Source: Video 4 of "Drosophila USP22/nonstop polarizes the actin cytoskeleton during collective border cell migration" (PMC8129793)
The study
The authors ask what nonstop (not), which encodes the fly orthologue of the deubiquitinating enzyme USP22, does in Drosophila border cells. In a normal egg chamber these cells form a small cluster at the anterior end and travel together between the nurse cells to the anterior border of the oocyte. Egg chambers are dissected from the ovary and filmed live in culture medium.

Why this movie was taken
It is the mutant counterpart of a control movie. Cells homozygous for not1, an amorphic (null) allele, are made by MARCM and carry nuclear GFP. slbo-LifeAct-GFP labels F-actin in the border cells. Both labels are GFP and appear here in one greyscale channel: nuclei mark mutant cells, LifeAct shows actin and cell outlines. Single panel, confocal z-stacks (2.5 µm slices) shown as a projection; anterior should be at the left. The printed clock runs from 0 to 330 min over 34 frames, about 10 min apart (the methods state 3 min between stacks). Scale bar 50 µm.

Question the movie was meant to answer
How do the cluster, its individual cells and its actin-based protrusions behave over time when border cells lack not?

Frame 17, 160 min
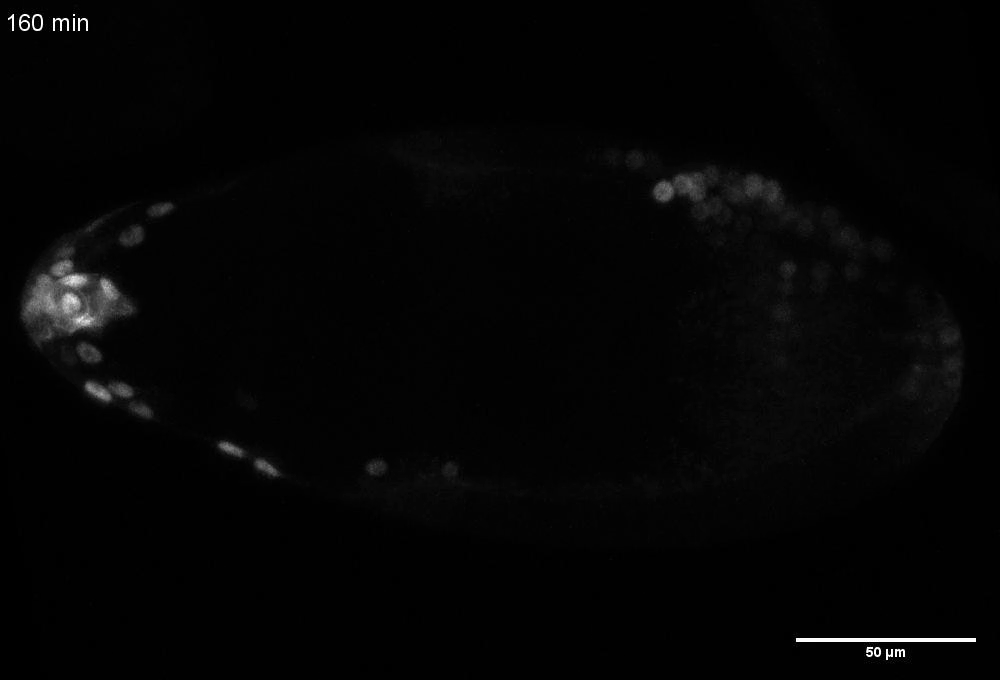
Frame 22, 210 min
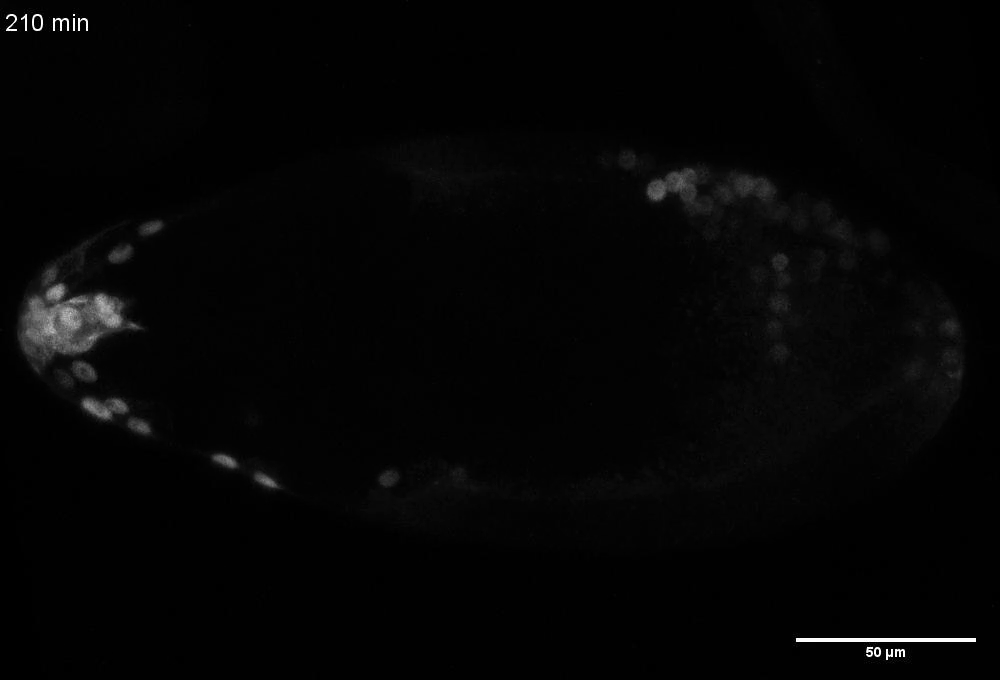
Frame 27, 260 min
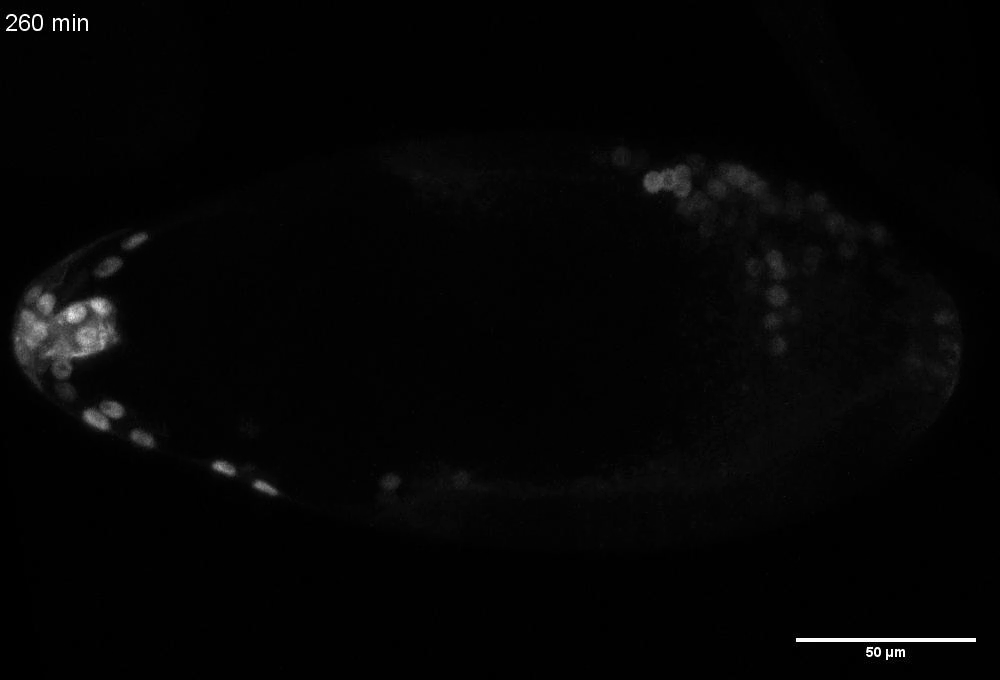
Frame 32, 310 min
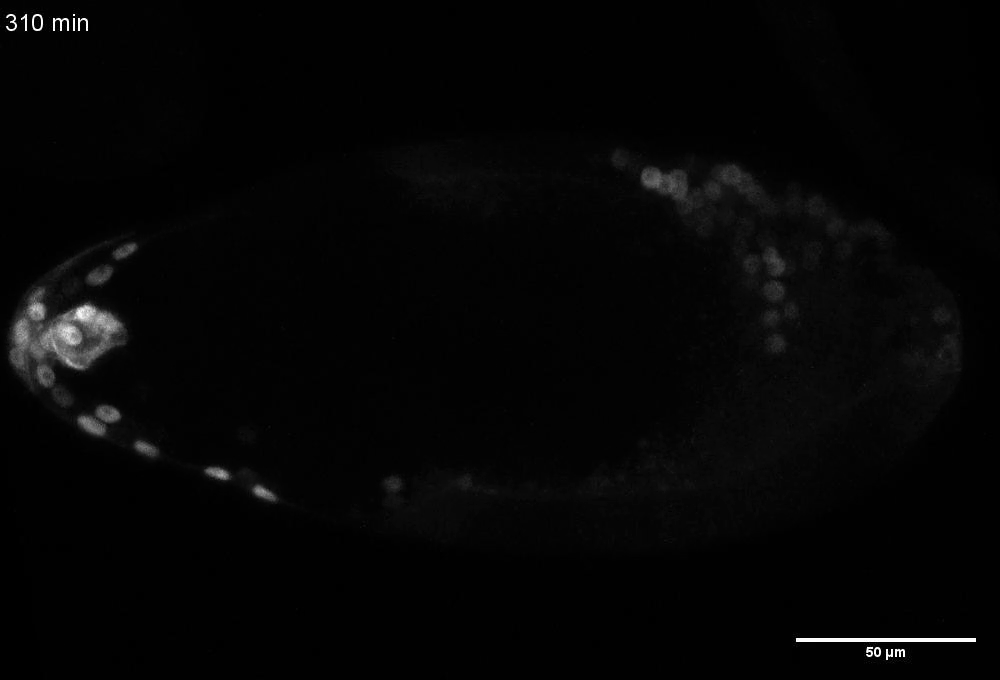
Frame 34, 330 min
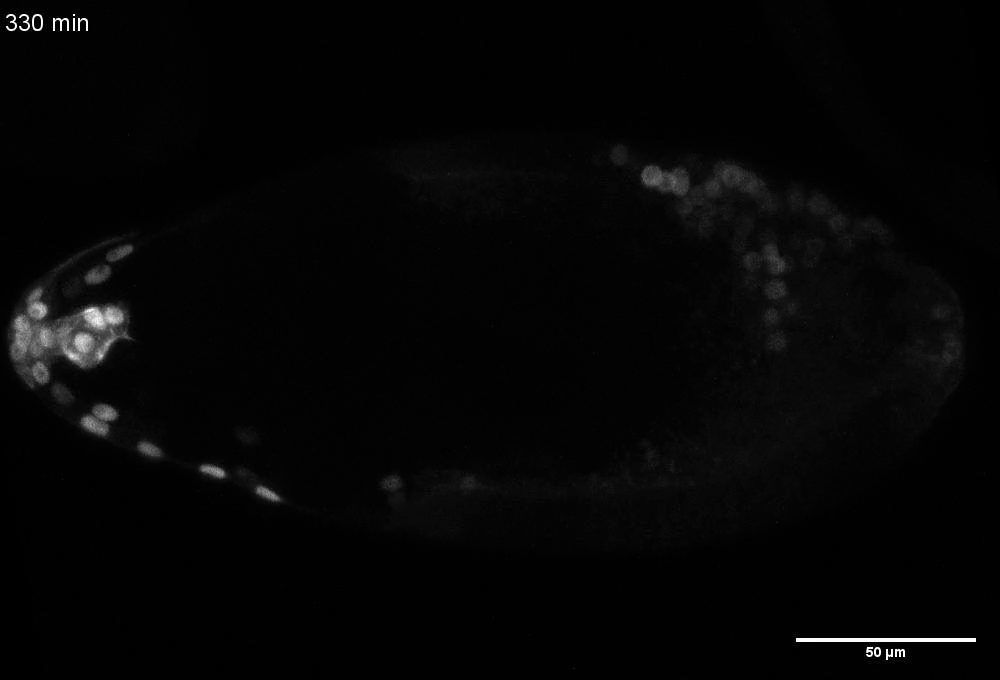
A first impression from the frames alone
A mutant flank nucleus travels to the anterior tip, overtaking its neighbours, and ends beside the cluster's neck. Seen: this nucleus lies about 20 µm behind the tip at 0–120 min and about 19 µm behind at 160–210 min. It then closes to about 14 µm by 260 min and 9 µm by 330 min. It starts slightly behind the bright elongated flank nucleus and ends far ahead of it. It also passes a dim neighbour that stays nearly still between about 190 and 330 min. The elongated neighbour becomes farther from the tip over the movie. The chamber's axis tilts by several degrees, which would carry a nucleus on this flank slightly away from the tip, so tilt does not explain the approach. Inference: either the nucleus moves inside a large flattened stretched cell, or the cell slides into the space behind the narrowing cluster, as if the epithelium were closing before the cluster has left. A former or would-be border cell rejoining the epithelium is a more remote possibility. The notes follow the cluster and do not mention this movement.

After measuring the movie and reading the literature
One flank nucleus drifts forward; cause unresolved
In one mutant fly egg chamber, one of ten tracked nuclei beside the stuck border-cell cluster shifts about 12 µm toward the front in the flattened image, past its neighbours, and this may be ordinary spreading of the covering layer mixed with a slow turn of the chamber.

What cannot be settled comes first. The file is a 2D projection without a membrane or stretched-cell marker, so depth and cell outlines are missing, and the tip-ward overtaking was not seen in the other chambers that could be tested.

Around the border cells, anterior follicle cells flatten into a thin layer over the growing nurse cells. The first reader saw one nucleus in that layer advance in a not1 chamber whose cluster stayed attached.

In projection the movement is real. One of ten tracked nuclei lies about 22 µm behind the tip for two hours and 9.9 µm behind it at 330 min, moving 0.09 µm/min at the end against scatter of 0.7 µm. It passes a dim neighbour that stays put. It ends 13.5 µm from the tip, beside the cluster neck. The bright elongated neighbour made its backward shift before the advance, not during it. Two upper-flank nuclei also approach the tip, by 3 and 7 µm, while six nuclei recede over the time they were followed.

Is it a turning chamber? I fitted a rigid 3D turn with free depths. For the whole movie it fits poorly (rms 3.5-4.9 µm), and a turn fitted to the others misses this nucleus by 16 µm. For frames 17-34, when the advance happens, a turn of up to 20° fits to 2.2 µm overall and 3.3 µm for this nucleus; fitted without it, the miss is 5.6-8.1 µm. Length change argues for less than about 10° of tilt, but growth may mask more. A turn could therefore supply a good part of the motion.

The controls cut both ways. In control V3 neighbouring nuclei separate from 18 to 35 µm and from 15 to 36 µm, and another pair converges, so large rearrangement of spacing is normal. Yet four of five nuclei there recede and the fifth gains only 2.7 µm axially; in mutant V5 none of five approaches. Ordinary spreading accounts for separation more readily than for a 12 µm advance.

My best reading, at about 50%, is spreading and shuffling within the flattening layer, perhaps helped by a small turn; a turn as main cause has about 25%, and sliding into space beside the neck about 15%. The cause is untested, as is any link to loss of not. The nearest opened paper, PMC8330916, reports that these nuclei spread out, but follows none past another. The source paper's live-imaging figure tracks the cluster only. What remains is a single nucleus in a single chamber, of low interest without 3D tracks.

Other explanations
1) Turn or tilt of the chamber's front seen in projection, about 25%. For: frames 17-34, nine nuclei, rigid fit rms 2.2 µm with A off by 3.3 µm when 20° per axis is allowed; upper-flank nuclei also approach; extra flank nuclei come into view. Against: with 10° allowed, rms is 3.0 and A is off by 4.8 µm; a turn fitted without A misses A by 5.6-8.1 µm (frames 17-34) or 16 µm (frames 1-34); length change 262 to 266 µm suggests no more than about 10° of tilt, worth about 4 µm, unless growth hides more. My earlier 3D-separation bound assumed D, E and F lie in the equatorial plane and is not decisive. 
2) Sliding into space beside the narrowing cluster neck before the cluster has left, about 15%. For: late acceleration and end position. Against: 1 cell; G, nearby, stays; V5, where the cluster does leave, shows 0 of 5 tracked nuclei moving tip-ward over frames 25-50. 
3) Identity swap, border cell rejoining the epithelium or other, about 10% together: A is never seen leaving the cluster and the intensities argue against a swap.

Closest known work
Nearest: PMC8330916 (opened, passages): anterior follicle cells flatten and by stage 10 squamous-cell nuclei are spread out. Same: nuclei of this layer separating. Differs: fixed stages, no tracked nucleus passing another. PMC4359740 (opened, passages): row-by-row flattening with junction disassembly and elongation along the long axis; no nuclear tracks in passages read. PMC7703951 (opened, passages): nurse-cell pressure drives flattening and anterior expansion. PMC9519887 (opened, passages): live imaging of delamination-defective border cells; nothing on flank nuclei in passages read. PMC10335704 (opened, passages): stretched cells flatten during border cell migration. PMC8496311: abstract only, not opened. What is left as new: one nucleus, in one chamber, shifting tip-ward past a neighbour in projection.

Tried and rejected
Automatic nearest-peak tracking: lost nuclei, discarded. The claim that B recedes during A's advance: rejected, B had moved by 160 min. Swap of A and G: disfavoured. Tip detection error: four thresholds agree. Rigid turn as sole cause: disfavoured over the whole movie, not excluded for frames 17-34. My own first argument that 3D separations rule out a rigid turn: withdrawn as decisive, since it assumed depths. Fixed spacing of control flank nuclei: rejected. Literature on closure after border cell departure or return to the epithelium: nothing relevant found.

